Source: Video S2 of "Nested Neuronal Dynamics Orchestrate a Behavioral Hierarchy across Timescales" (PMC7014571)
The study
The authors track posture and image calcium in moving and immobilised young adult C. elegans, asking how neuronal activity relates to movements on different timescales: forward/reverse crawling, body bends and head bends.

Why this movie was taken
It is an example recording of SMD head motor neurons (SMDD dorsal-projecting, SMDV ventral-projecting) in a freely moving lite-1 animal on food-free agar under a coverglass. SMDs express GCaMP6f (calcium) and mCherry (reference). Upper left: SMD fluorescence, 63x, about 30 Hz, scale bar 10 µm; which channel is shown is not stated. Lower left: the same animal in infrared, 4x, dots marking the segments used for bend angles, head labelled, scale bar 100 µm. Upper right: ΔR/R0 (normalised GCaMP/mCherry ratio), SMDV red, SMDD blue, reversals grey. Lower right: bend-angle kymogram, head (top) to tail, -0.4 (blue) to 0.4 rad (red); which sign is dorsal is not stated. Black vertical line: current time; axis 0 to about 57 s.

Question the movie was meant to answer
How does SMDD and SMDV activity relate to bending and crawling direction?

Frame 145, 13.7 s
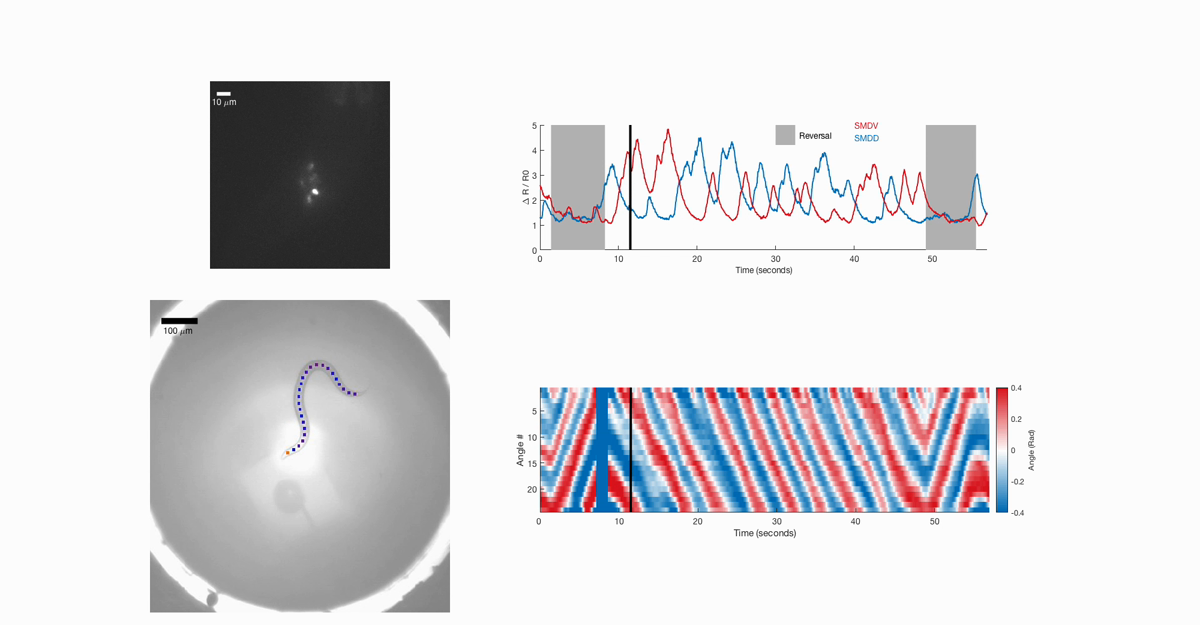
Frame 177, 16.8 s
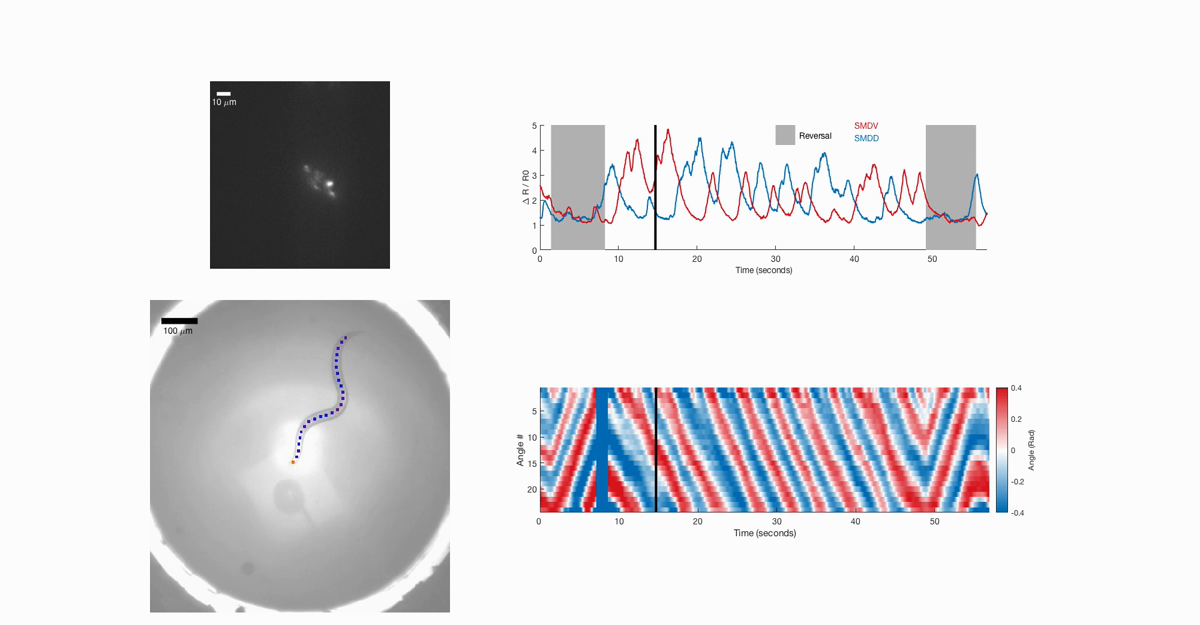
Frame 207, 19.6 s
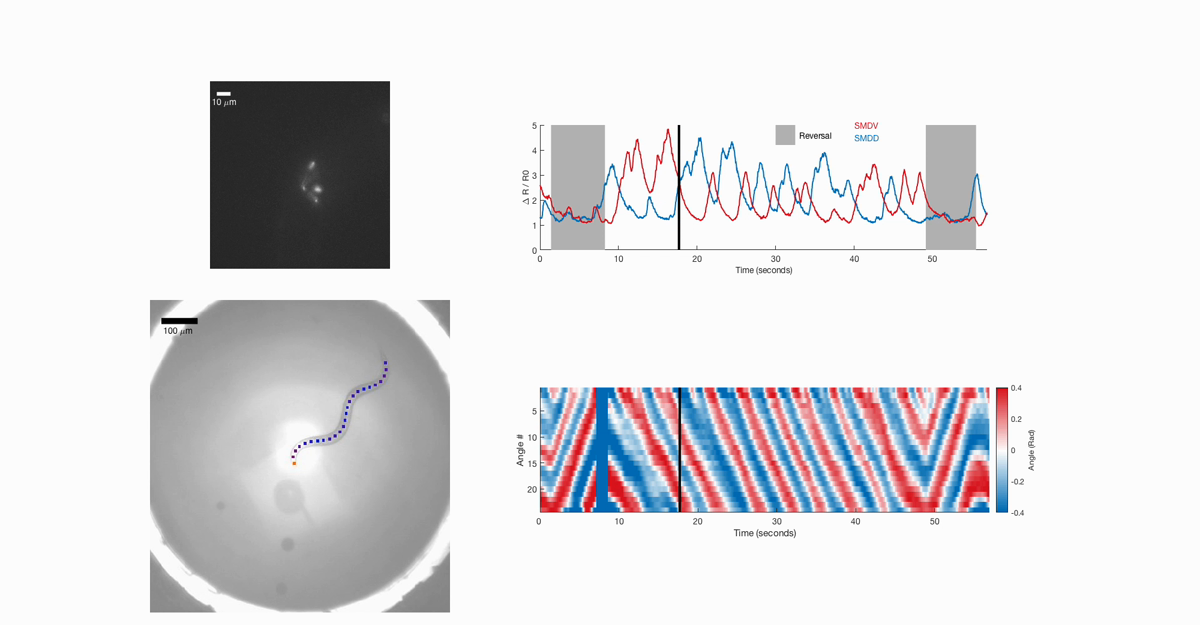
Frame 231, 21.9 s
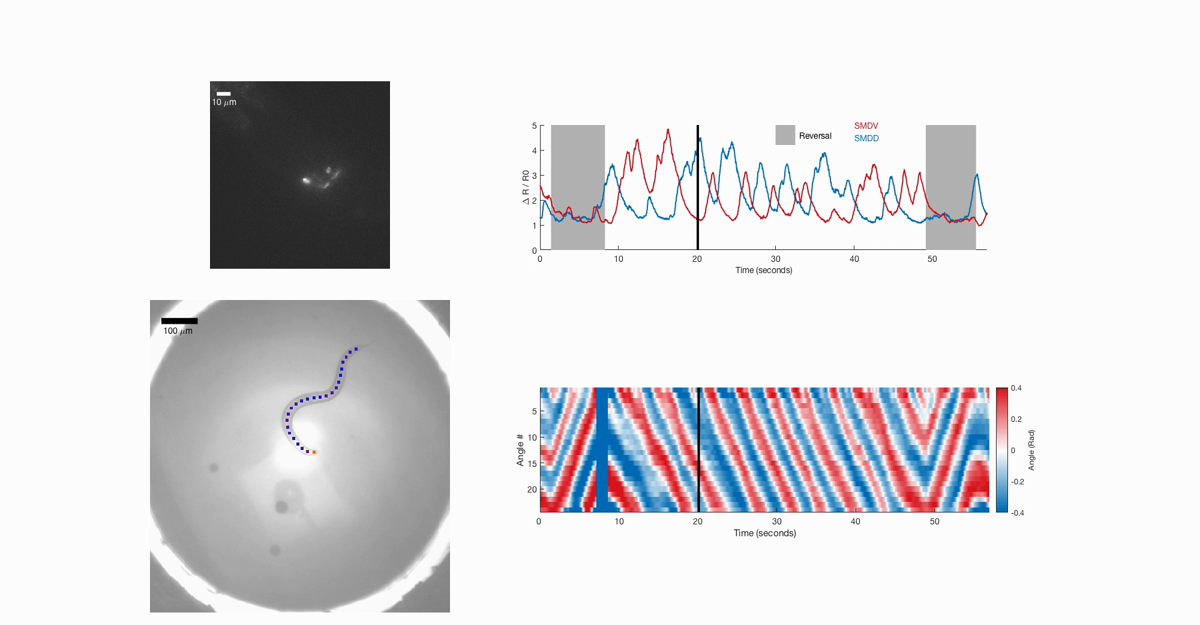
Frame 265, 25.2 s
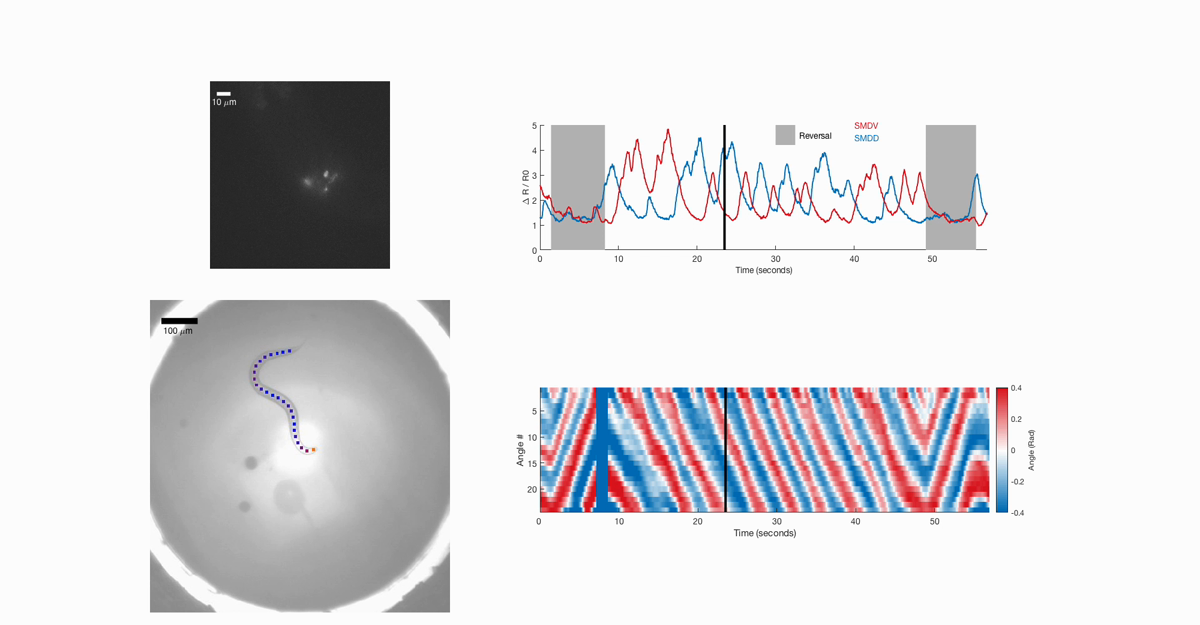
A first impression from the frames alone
A slow dorsal/ventral dominance shift lies under the faster SMD alternation, and turning follows it. Seen: SMDV peaks dominate at about 10-17 s plot clock, SMDD until about 40 s, then SMDV again, while the 3.5-4 s alternation mostly continues. The body axis turns about 180° toward the SMDD side in the middle block and slightly the other way in the flanking blocks, with a lag of roughly 2 s. Inference: a slow steering signal may add an offset to a head oscillator, giving gradual curving without a change of crawling state. Ablation phenotypes (circling) are consistent with this, but an upstream signal or posture feedback could set both.

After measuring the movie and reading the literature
Worm curves while dorsal head neurons are busier
In one forward run of one worm, the ventral, then the dorsal, then again the ventral head motor neurons were the busier pair for 8 to 23 seconds each, and the worm curved dorsally during the dorsal block and went roughly straight in the other two; whether the neurons steer or simply follow lopsided neck bending cannot be told here.

Two limits come first. The tests that would show steering (biasing one SMD class, many runs) cannot be done on this movie, and only 1 of 3 blocks turned as described.

SMD neurons drive the head muscles: SMDD bends the head dorsally, SMDV ventrally. Here they alternate about every 3.5-4 s in a 40 s forward run. The first reader noticed that one side is busier for several cycles, and that the worm curves that way.

The shift in dominance is in the plotted data: mean SMDD-SMDV is -1.71, +1.02 and -0.83 in the three blocks, and 47% of the power of the difference lies below 0.1 Hz. The dorsal curve is real too: the axis turns 168 deg in the middle block, with the sign taken from Fig 5C. The flanking blocks show +12 and +1 deg, so ventral dominance goes with roughly straight crawling. By cycle, SMD and turn signs agree in 7 of 9, the same score as 'always dorsal'; 2 of 4 ventral-dominant cycles turned ventrally. The 2 s lag is not stable, and the SMD-turn association has p = 0.08 against surrogates.

A crawling worm's body follows its neck, so unequal neck bends should curve the path. The slow SMD difference follows slow neck bending (r = 0.80, p = 0.006; same sign in 7 of 9 cycles), and neck bending goes with turning (r = 0.78, p = 0.03). Much of the dominance comes in double-peaked half-cycles, four of whose peaks the authors mark as unilateral, head-cast oscillations. I therefore read it mainly as the sum of unequal bends and head-casts, at 0.6. Several results weaken this. Each signal loses significance once the other is regressed out at most lags tried; SMD matches turning better than neck bend at zero lag; from 26 to 34 s the worm turned 30 deg with mean neck bend near zero; the first block exceeds the posture prediction.

The source paper plots half of this recording (Fig 5C), excess slow SMD power (Fig S5A-B) and unilateral oscillations in long alternations (Fig S7E). Figs 6 and S6 compare only forward with reverse. I found no curvature analysis. The steering role of each side is published: killing SMDD gives ventral circling, SMDV dorsal circling.

What is left is one spontaneous example in one run of one worm; the cause is untested. No other movie has SMD traces. The authors' 11 SMD recordings could settle it.

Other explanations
1. Slow steering command added to the SMD oscillator. For: dominance lasts 8-23 s, residual in the first block, dominance left outside double-peaked half-cycles in the middle block, SMDD or SMDV ablation gives circling. Against: no stable lead; with neck bend regressed out r = 0.42, 0.58, 0.68 at neck lags 2, 3, 3.5 s, p = 0.24, 0.13, 0.09; 1 of 3 blocks turns as predicted. About 0.2; not excluded.
2. Proprioceptive feedback, curved posture drives SMDs. For: SMDs are stretch-sensitive; slow neck bend leads SMD by about 0.9 s at sigma 2 s, though calcium lag could do this. Against: unilateral oscillations also occur in immobilised worms (Fig 7H). Overlaps with the best explanation and cannot be separated.
3. A constant dorsal curving tendency plus unrelated SMD variation. For: 'always dorsal' scores 7 of 9 cycles, 9 of 9 at 3 s lag. Against: turn rate is not constant; it is high at 20-28 s and near zero after 42 s. About 0.15.
4. After-effect of the reversal for the first ventral block only. For: follows the reversal closely; Fig S5E-F. Against: the first post-reversal peak is SMDD (9.2 s). About 0.3 for that block.
5. Ratio artefact: the two neurons trade dominance and both return near 1.1-1.5 repeatedly. Under 0.05.

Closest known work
Nearest: PMC6010301 (opened; Yeon 2018). SMDD ablation gives ventral circling, SMDV ablation dorsal circling; SMDs 'play a role in steering forward locomotion'; SMD calcium follows bends. Same: which side steers the forward path. Left as new: a spontaneous dominance shift within one intact run, one example.
PMC7014571 (source, opened): same recording, head-cast-linked unilateral oscillations; no curvature analysis found.
PMC7819614 (opened): thermotaxis model; slow signals reach dorsal and ventral neck motor neurons, 'regulating the balance', and change steering curvature on scales longer than head swings. Same idea; model only.
PMC13246447 (opened): SMDD/SMDV encode head curvature in most datasets and turn direction; concerns reorientations in the passages read.
PMC4854516 (opened): SMD tracks head bends, ablation reduces bend amplitude; no slow component in passages read.
PMC13661047 (opened): anticorrelated SMDD and SMDV clusters in restrained worms; no turning.
PMC8439659 (abstract only): population decoding of curvature.

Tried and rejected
Fixed 2 s lag: varies with smoothing. Opposite turning in flanking blocks: net +12 and +1 deg. 'Neck bend explains turning and SMD adds nothing': withdrawn, because the reverse test also fails at 1.25-2 s lag. 'Neck predicts turning better': only by the lagged slow correlation in a check (0.85 vs 0.77) and at 3 s lag per cycle (0.61, p = 0.08, vs 0.41, p = 0.27); the reverse at lag 0 (0.55 vs 0.74) and 2 s (0.40 vs 0.48, neither significant). Raw brightness by block not used, since the channel shown is not stated.

